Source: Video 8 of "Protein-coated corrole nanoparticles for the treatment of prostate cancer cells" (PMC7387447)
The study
The authors make nanoparticles with a core of a fluorescent gallium corrole, (2)Ga, coated with human serum albumin (HSA), add them to cultured human prostate cancer cells (DU-145), and study how the corrole interacts with the cells and affects them.

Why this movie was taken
The usual preparation holds both nanoparticles and single albumin molecules carrying corrole. Here the nanoparticles were separated by three rounds of centrifugation and resuspension (the pellet) and tested alone; a companion movie tests the supernatant. Live DU-145 cells were filmed immediately after adding 10 µM of the isolated (2)Ga/HSA nanoparticles to the well. Single greyscale panel, widefield fluorescence, IN Cell Analyzer 2000, ×20 objective. Brightness reports the corrole's own fluorescence (for (2)Ga uptake imaging the methods give CFP-filter excitation and CY3-filter emission); no other dye is mentioned. The printed clock (min:s) runs from 00:00 to 10:00 over 21 frames, about 30 s apart. No scale bar.

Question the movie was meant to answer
When only the isolated nanoparticles are added, does corrole fluorescence become associated with the cells, and if so where and when?

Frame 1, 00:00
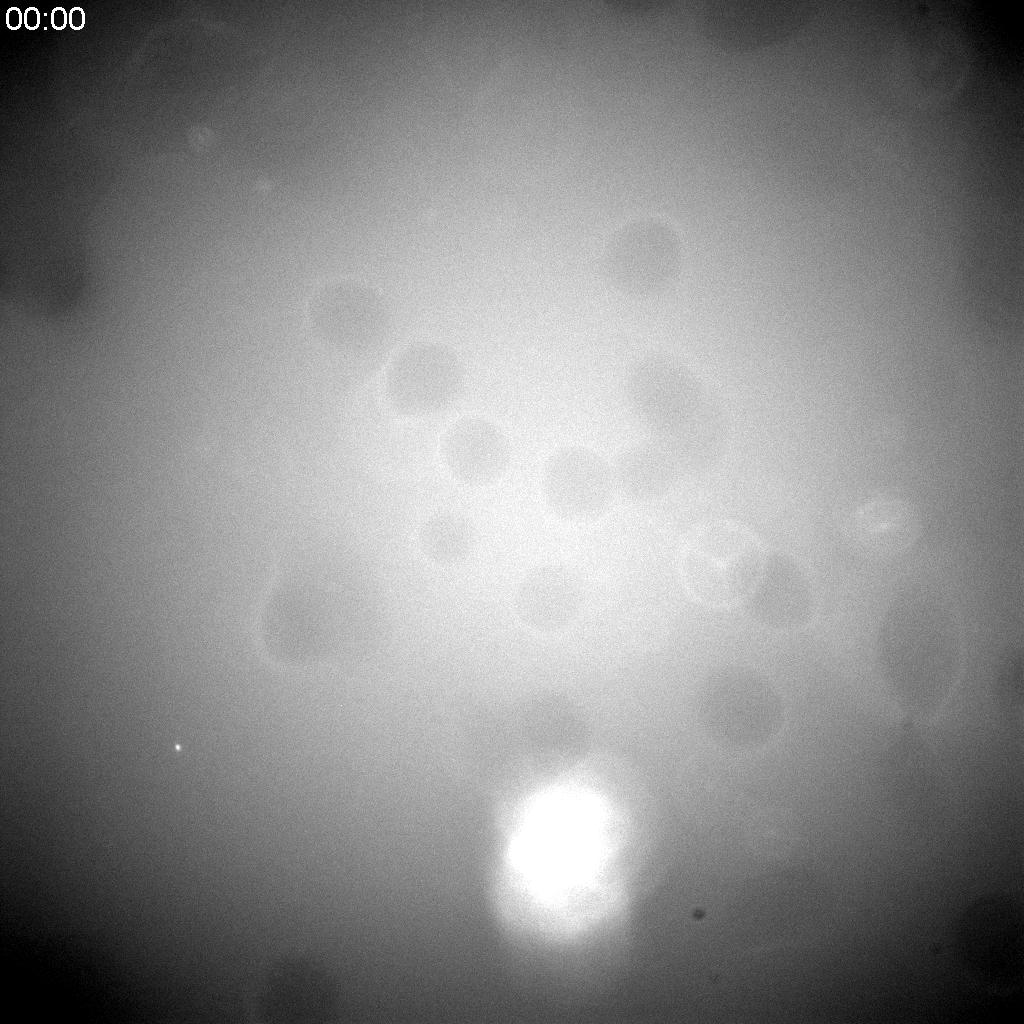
The system is a population of live DU-145 prostate cancer cells that has just met gallium corrole, a lipophilic, fluorescent and potentially toxic molecule packed into the core of albumin-coated particles. In related gallium corrole particles the core is hydrophobic, the protein is held on non-covalently, and packing strongly quenches the emission (PMC6381154), so corrole should also brighten as it leaves the core. Each plasma membrane should keep whole particles out. Corrole could enter if the cell engulfs particles by endocytosis, which usually takes minutes or longer, or if molecules leave the particle and partition into membranes. Dissolved albumin-corrole has been largely removed, so the experiment asks whether particles alone can deliver corrole, and whether it stops at the surface or gets inside.

At this moment the corrole is mostly outside. The medium glows, and the readable cells stand out as rounded, darker silhouettes because their volume displaces fluorescent medium and holds little corrole of its own. Some cells have faint pale rims, which could be early surface binding but could equally be refraction or defocus at the edge of a rounded cell. One object is already saturated; it is probably a dead, leaky cell that bound corrole at once, or a particle aggregate, and a single frame cannot separate these. The silhouettes are the baseline: uptake should fill them in or give them persistent bright rims.

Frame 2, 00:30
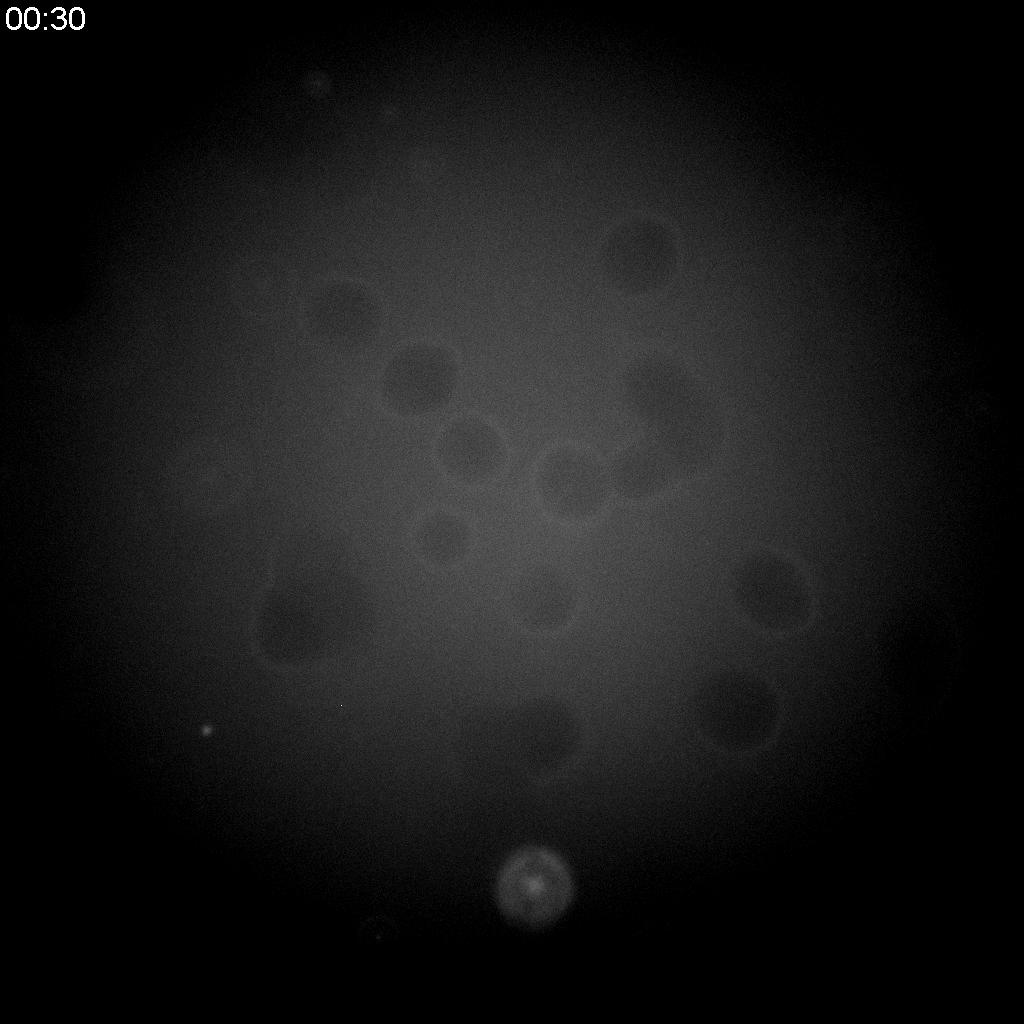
Most DU-145 cells still keep the corrole outside: the same rounded cells remain darker than the medium, and none has filled in. Half a minute is short for engulfing much particle cargo, so this fits intact membranes with little transfer so far. Faint rims persist around several cells, but are too weak to separate early surface binding from edge optics.

The sharp fall in medium fluorescence is not uptake, because the cells gained no matching signal. The freshly added suspension may still be mixing, but a change in exposure or display scaling could dim everything at once, so brightness cannot be compared directly across this step.

Small ringed and point-like bodies have shifted or vanished while the cells stayed almost in place, so these are probably suspended particles or debris carried by the fluid. The saturated object's place is now near a smaller disc with a central spot. My dead-cell reading is therefore less secure: it could be a defocused, drifting aggregate, a floating cell, or a different object.

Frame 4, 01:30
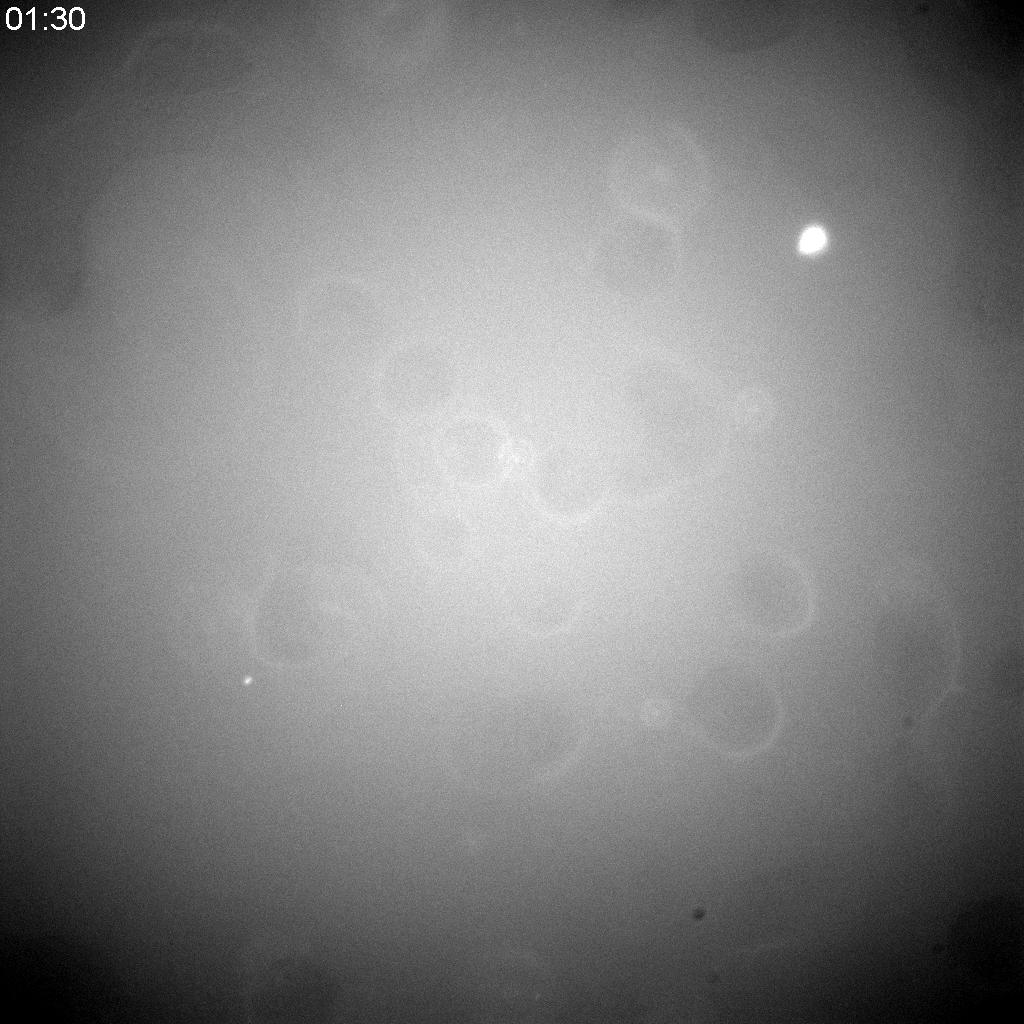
The DU-145 cells have lost most of their darkness against the medium, the first hint that corrole is collecting on or in them. Overall brightness has jumped back almost to its starting level, yet the silhouettes that were clear at that level are now faint, so the changed brightness alone does not explain it. Most cells are still level with or slightly darker than the medium, so little has been taken on. A focus shift, or more out-of-focus light above and below the cells, could contribute, and I would not yet call it uptake.

Rims slightly brighter than the medium now trace several cells, clearest as crescents on the two lower cells toward the right and on the touching central cells. This is where corrole would appear first if particles docked or handed molecules to the plasma membrane, yet one-sided arcs also fit edge optics, so early binding is only possible.

Ringed bodies lie beside a few cells, including between two central ones, but contact cannot be told from overlap in depth. Bright bodies keep changing position while the cells stay put, and a compact saturated one has appeared near the edge of the group. Suspended aggregates explain this better than my initial idea of an attached dead cell, though a floating cell remains possible.

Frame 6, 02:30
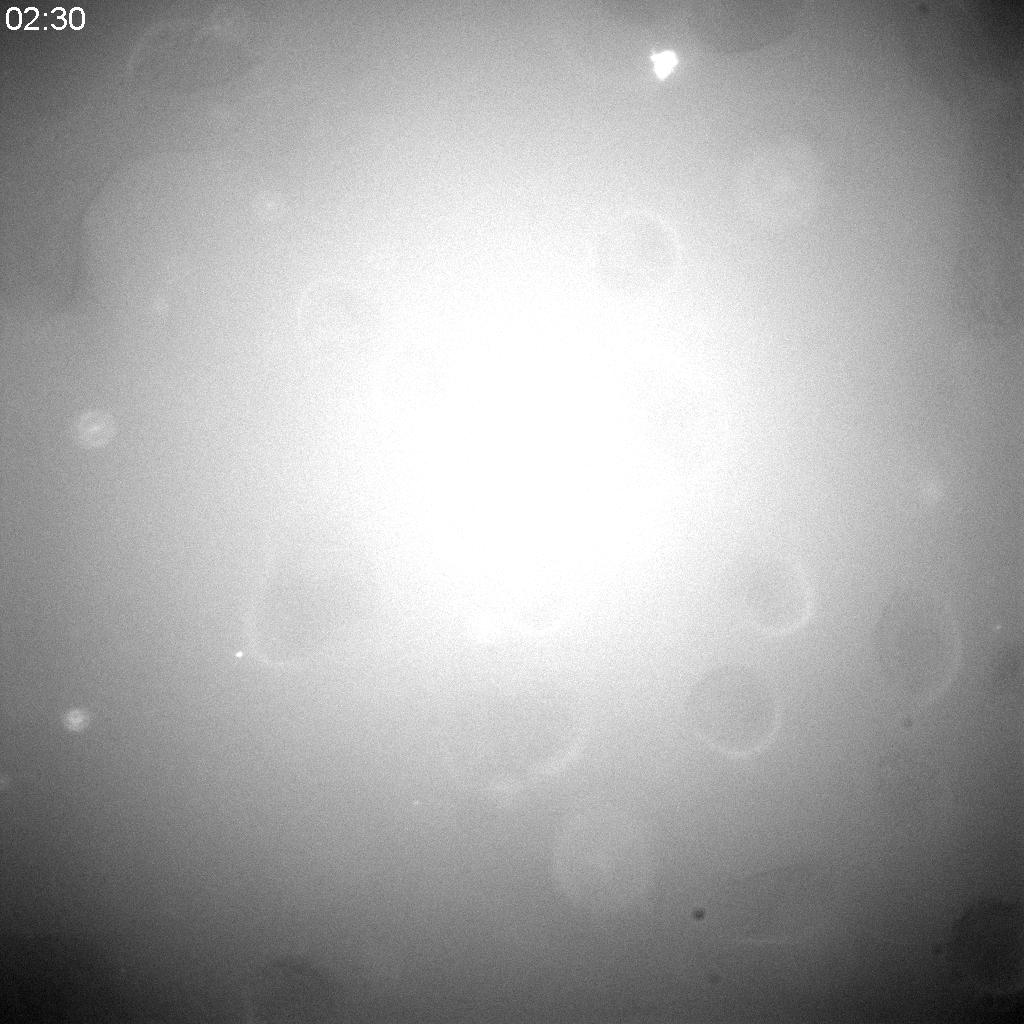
The DU-145 cells still show no clear corrole uptake: where they can be read, their interiors remain darker than the surrounding medium and none has developed internal spots. Intact membranes and slow endocytosis would explain this, although weak uptake could hide beneath the out-of-focus glow. The medium signal climbs until the central cells are lost to saturation, so their apparent filling is not evidence of entry. Mixing suspension may contribute, but exposure or scaling remains possible.

The rims persist, but their crescents mostly face away from the middle of the field, whichever side of it the cell lies on. Membrane binding should not follow that geometry, so I now favour refraction at rounded cell edges over early binding, without excluding a weak bound layer.

The ringed body between the two central cells has gone by 02:00, so it had not docked stably. The saturated object's successive positions fit a drifting, probably tumbling aggregate, while a small bright particle shifts only slightly beside the left-hand cell, perhaps loosely held or settled.

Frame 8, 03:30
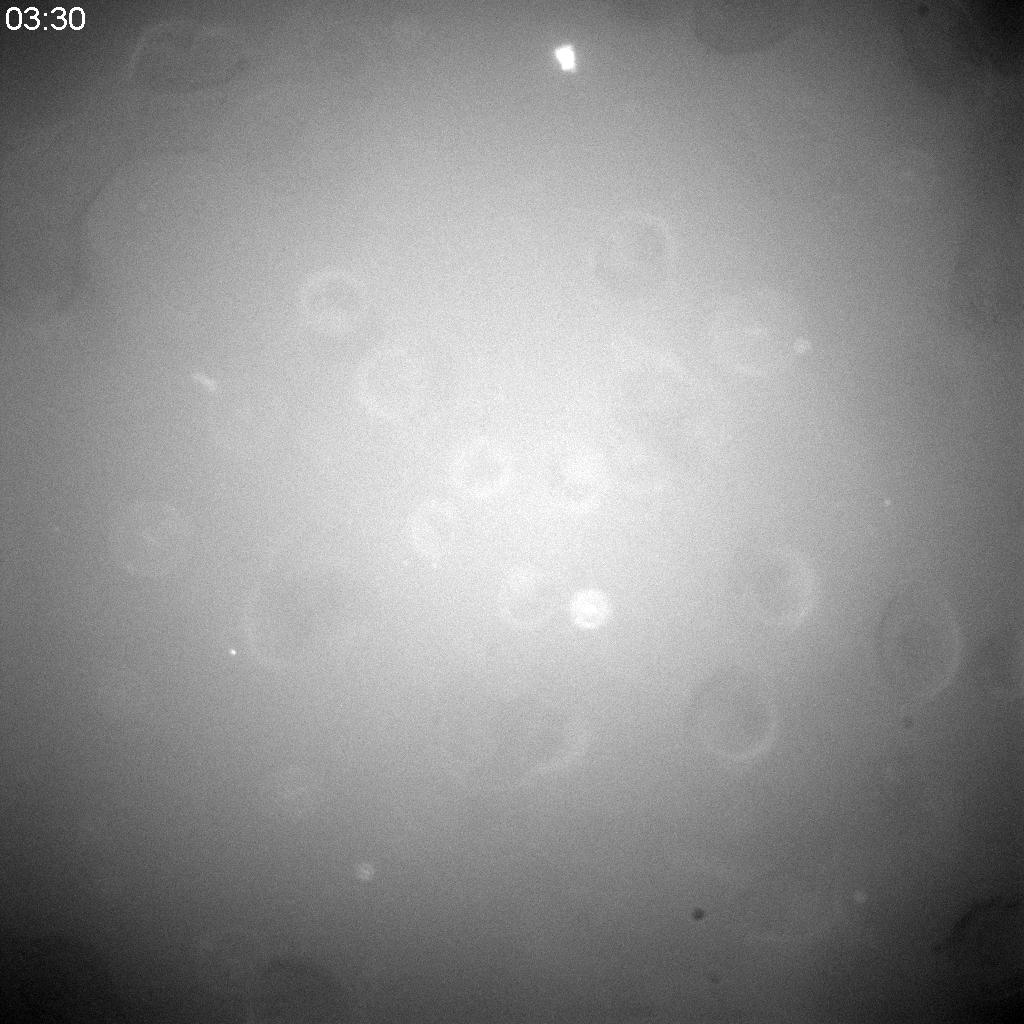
The central DU-145 cells have switched from darker to slightly brighter than the medium, the first real sign that corrole is associating with them. The fall in brightness after 03:00 lets them be read again: they have pale, broad rims around centres that are now about level with the medium, where at the start whole cells were dark at the same medium brightness. About eight of thirteen cells that can be followed now exceed the medium on average; the left-hand pair and several outer cells do not yet.

Refraction can still shape the rims, which are fairly complete near the middle of the field and one-sided, facing outward, on peripheral cells. It moves light around an edge, however, and should not add a net gain across the whole cell. Corrole bound at the surface or held just beneath it is now the better explanation, but no internal structure shows entry, and a focus change may contribute.

Particles remain mobile outside the cells. The saturated aggregate drifts steadily past them, and a bright ringed body now sits beside a lower central cell, probably a defocused particle, with contact unproven. The small particle by the left-hand cell moved away by 03:00 and then back, which suggests jostling or loose tethering rather than firm docking or engulfment.

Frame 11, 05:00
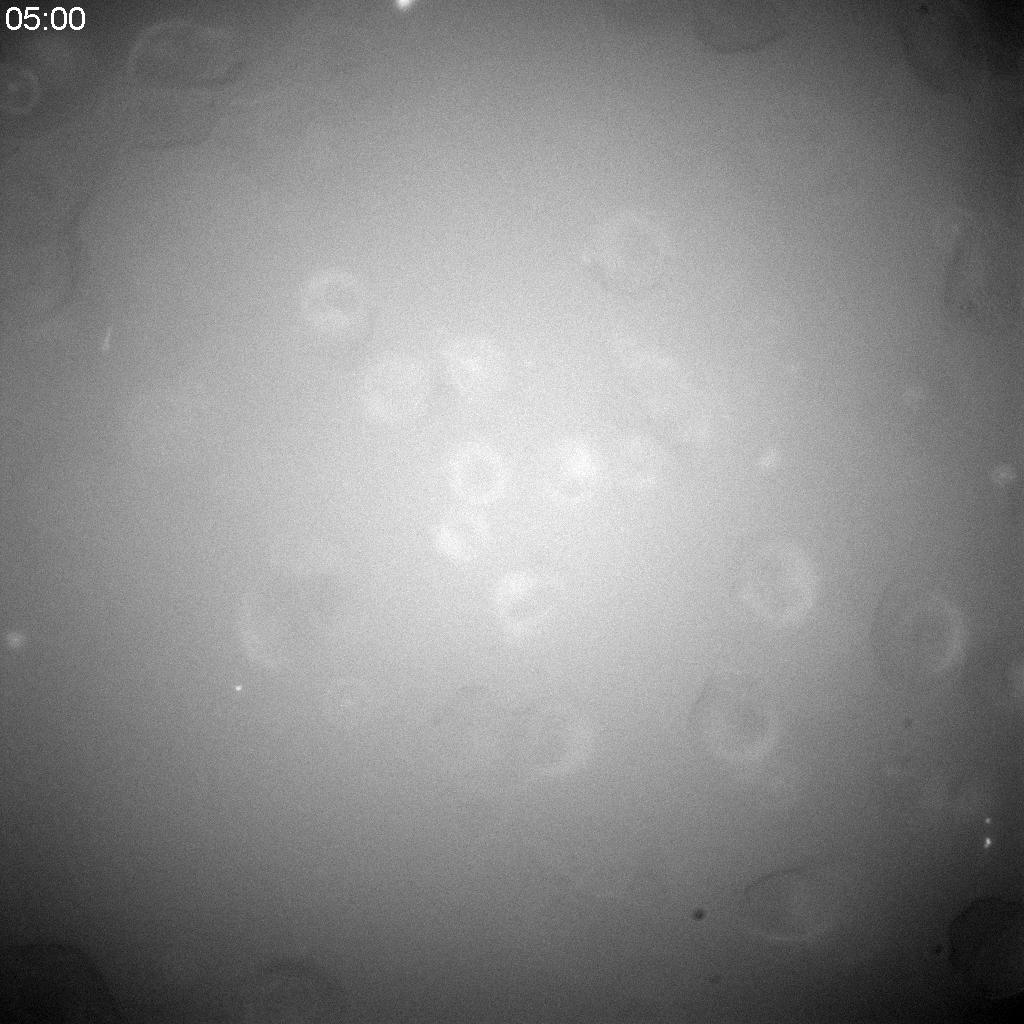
Almost every DU-145 cell that can be read now carries more signal than the medium around it, so corrole is becoming associated with the population and not just with a few cells. The clearest are three central cells, which each keep a bright patch to one side of a dimmer zone, in the same place from 04:00 through 05:00 although the medium brightens and dims again. The lower cell's patch faces the middle of the field, the opposite of what my edge-refraction explanation predicts. Corrole could be gathering at the membrane or in cytoplasm beside a dimmer nucleus, but widefield cannot separate these from particles resting above or below the cell.

The pale rims of the two lower cells toward the right have also become broader and more complete, and the upper of the two is now among the brightest relative to its medium. The inner cell of the left-hand pair is the exception and stays dark, so neighbours differ in when they gain signal.

Most particles still pass by. The ringed body beside the lower central cell was gone by 04:00, the saturated aggregate is leaving the field, and the small particle by the left-hand cell keeps creeping, so it is not firmly docked.

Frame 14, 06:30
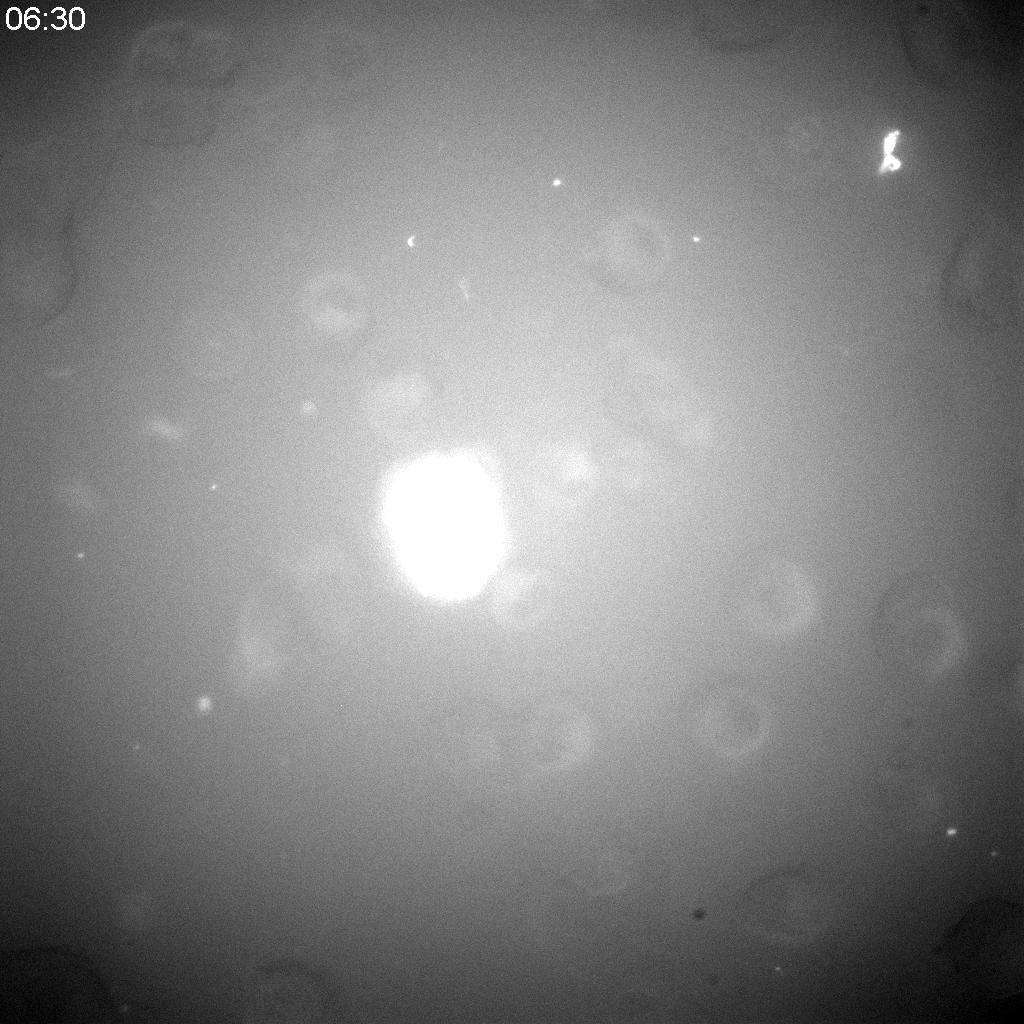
The DU-145 cells keep gaining signal relative to the medium: all those that can be read, including the outer ones, are now brighter than their surroundings, though unevenly and only slightly. The right-hand central cell and the lower central cell keep their patches on the same side throughout. The upper-left cell also keeps one, facing the middle of the field and a little clearer by 06:30, which edge refraction alone explains poorly. Corrole at the membrane or in peripheral cytoplasm, beside a dimmer nucleus, is plausible, but entry is unproven.

The huge saturated body at 06:30 is probably not sudden uptake. The two touching cells beneath it were only slightly brighter than the medium at 06:00, and it is larger than either, so a thick, defocused aggregate drifting over them fits best; a floating, corrole-loaded dead cell or cell clump is possible. Another irregular aggregate tumbles in the same field, well away from these cells, and more small, sharp particles appear, perhaps settling toward the cells.

The outer left-hand cell's new patch needs to persist before it counts, and the round body above the central pair had vanished by 05:30, so it was probably suspended material, not an attached cell.

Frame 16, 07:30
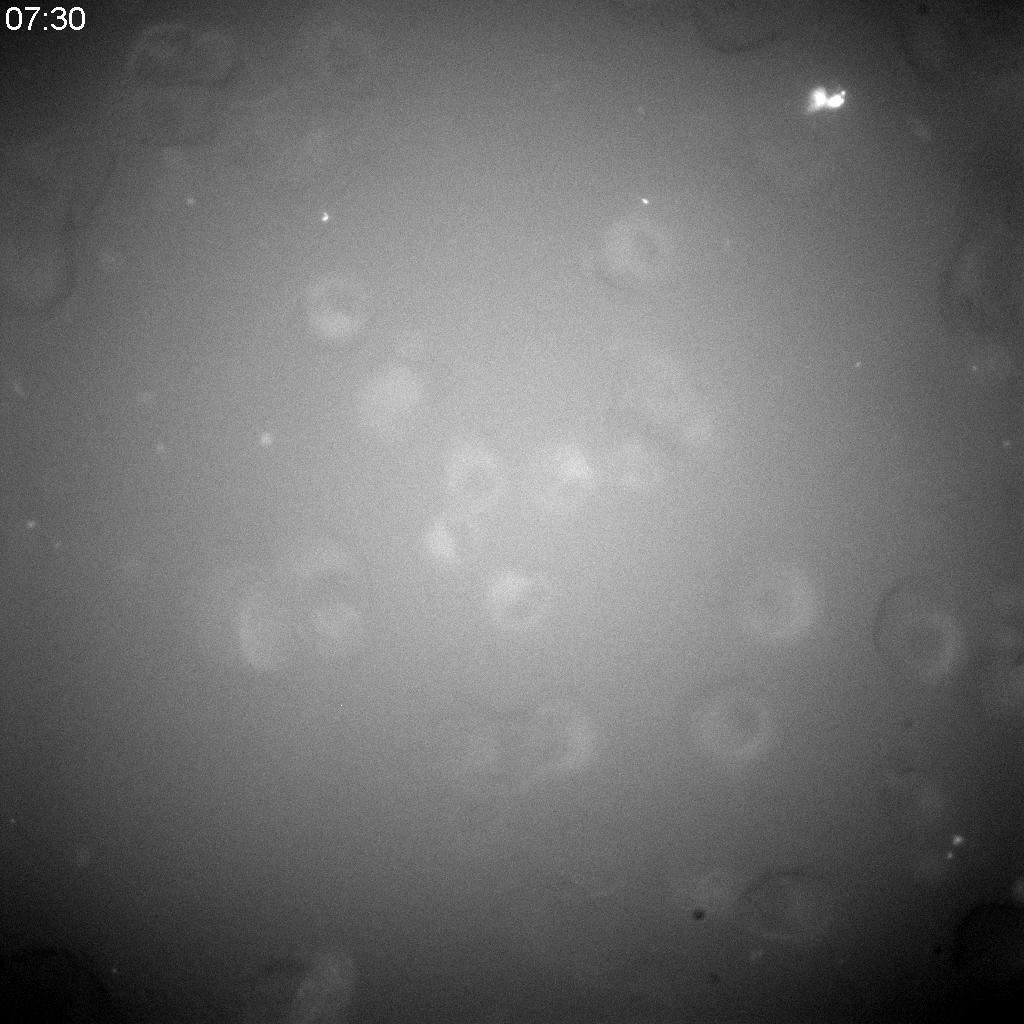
The DU-145 cells now all show a modest gain over the medium, and they keep it while the medium dims. The right-hand and lower central cells and the upper-left cell hold their patches in place, which favours material associated with the cell over passing particles. Membrane or peripheral cytoplasm remain the likeliest sites, but surface and interior cannot be separated. The cell above the touching pair, one of the dark silhouettes at the start, is now pale across most of its area, so it is loaded more evenly or lies out of focus.

The large saturated body passed without delivering a sudden corrole load. By 07:00 the two touching cells beneath it are exposed again, about as bright as their neighbours, with the lower one showing a patch on its outer side. This supports a drifting aggregate and shows that proximity to cargo is not uptake.

The outer left-hand cell is pale well beyond an outward-facing crescent and brighter than the medium as a whole, so it too has probably taken on some corrole; its inner neighbour, the last to change, is only just above the medium and partly covered by a pale body. The small sharp particles drift sideways with the tumbling aggregate, so my suggestion that they were settling now looks weak.

